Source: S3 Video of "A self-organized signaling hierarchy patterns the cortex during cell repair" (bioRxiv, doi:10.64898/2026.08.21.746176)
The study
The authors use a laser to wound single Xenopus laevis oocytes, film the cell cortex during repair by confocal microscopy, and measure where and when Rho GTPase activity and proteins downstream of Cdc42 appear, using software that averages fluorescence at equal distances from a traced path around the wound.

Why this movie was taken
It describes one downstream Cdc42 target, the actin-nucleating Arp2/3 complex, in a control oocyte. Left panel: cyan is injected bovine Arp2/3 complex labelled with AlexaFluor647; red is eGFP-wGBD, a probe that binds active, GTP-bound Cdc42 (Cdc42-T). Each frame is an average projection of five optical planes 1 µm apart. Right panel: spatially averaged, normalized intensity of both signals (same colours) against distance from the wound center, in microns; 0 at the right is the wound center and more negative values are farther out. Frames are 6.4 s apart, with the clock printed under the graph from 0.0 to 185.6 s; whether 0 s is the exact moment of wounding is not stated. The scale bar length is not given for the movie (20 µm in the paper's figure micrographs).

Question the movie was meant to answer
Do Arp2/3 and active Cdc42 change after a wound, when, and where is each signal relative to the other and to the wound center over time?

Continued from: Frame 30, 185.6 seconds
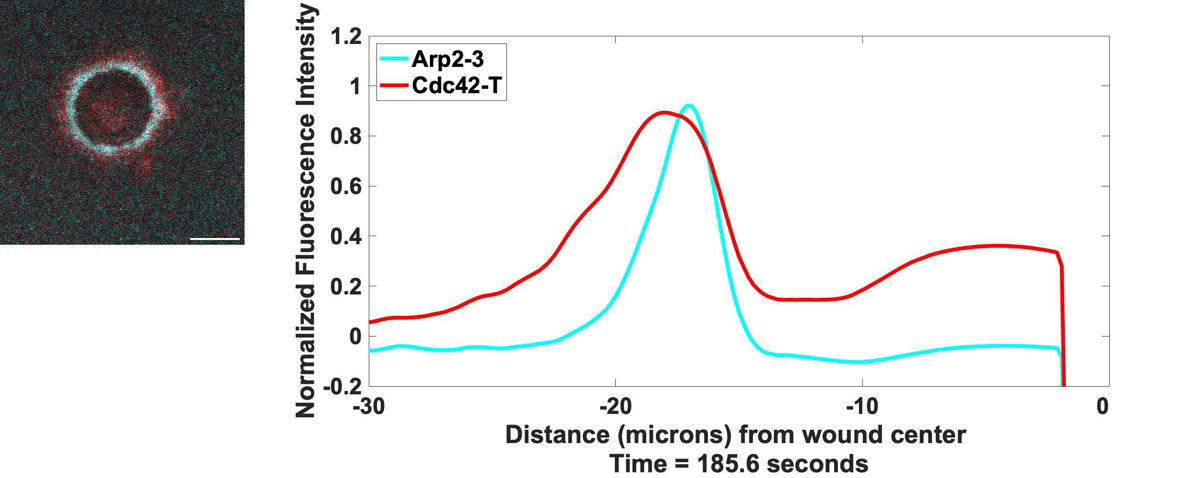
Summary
A torn Xenopus oocyte must patch its membrane and rebuild the cortex beneath it. In earlier work, calcium entry leads to concentric Rho and Cdc42 zones; Rho drives myosin-2 contraction, while Cdc42 promotes Arp2/3-dependent branched actin. Here the cortex was quiet until wounding, between 12.8 and 19.2 s. Arp2/3 signal then dropped inside the hole, and wGBD rose around its edge. The hole shrank, its wGBD rim moving in with it, and largely filled between 57.6 and 64.0 s, probably through patching or returning cytoplasm.

The lasting repair zone formed farther out, about 25 µm from the center. Active Cdc42 was weakly raised there by 51.2 s, Arp2/3 barely; both then climbed to about 0.7 by 121.6 s. The ring next closed inward, speeding up from about 0.035 to 0.1 µm/s, consistent with growing actomyosin pull, though myosin was not imaged. By 185.6 s Arp2/3 peaked at 17 µm, near the front of a broader Cdc42 zone, with the wound still open.

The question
The movie answers clearly that both signals change, and largely when and where, for this one oocyte. Both start flat (0.0 s). At 51.2 s the distal wGBD band is more evident than Arp2/3, which becomes clear about one frame later, but weak signals on separate scales leave the exact lag uncertain. By 70.4 s they rise together in one ring. At 121.6 s Arp2/3 is a narrower band within the Cdc42 zone, peaking 0.2–0.3 µm closer to the center; the offset reaches about 1 µm by 179.2–185.6 s. Arp2/3 thus overlaps active Cdc42 but favors its front. Causation is not tested, and final closure is not shown.

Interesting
1. Central wGBD signal persists without an Arp2/3 peak, declining slowly from about 0.45 to 0.36. In other oocytes filmed for the same study it is weaker, fades, or is absent, so it is not a constant part of repair. It could be nonspecific signal on damaged membrane, or active Cdc42 lacking its activators. I am confident of the mismatch, not of its cause. Wounding oocytes with a non-binding wGBD mutant, or imaging N-WASP, would help.

2. Late on, the rear of the Cdc42 zone advances only about half to two-thirds as far as the rear of Arp2/3. Cdc42 inactivation may lag Arp2/3 clearance. This is moderately sure: a static wGBD patch that predates the wound does not cause it, but an uneven ring can still broaden an average. Line profiles at many ring sites, and perturbing Cdc42 GAPs or RhoGDI, which can extract active Cdc42 from this membrane [PMC6910828], would test it.

3. The total Arp2/3 around the ring stops rising at about 140 s and falls by roughly 10–15% by 185.6 s, even as crowding keeps its peak climbing. Branched actin turnover may exceed recruitment during closure. Distant cortical Arp2/3 stays level meanwhile, which argues against simple bleaching, but this is one oocyte on a normalized display. FRAP of Arp2/3 and integrated ring intensity in raw data would test it.

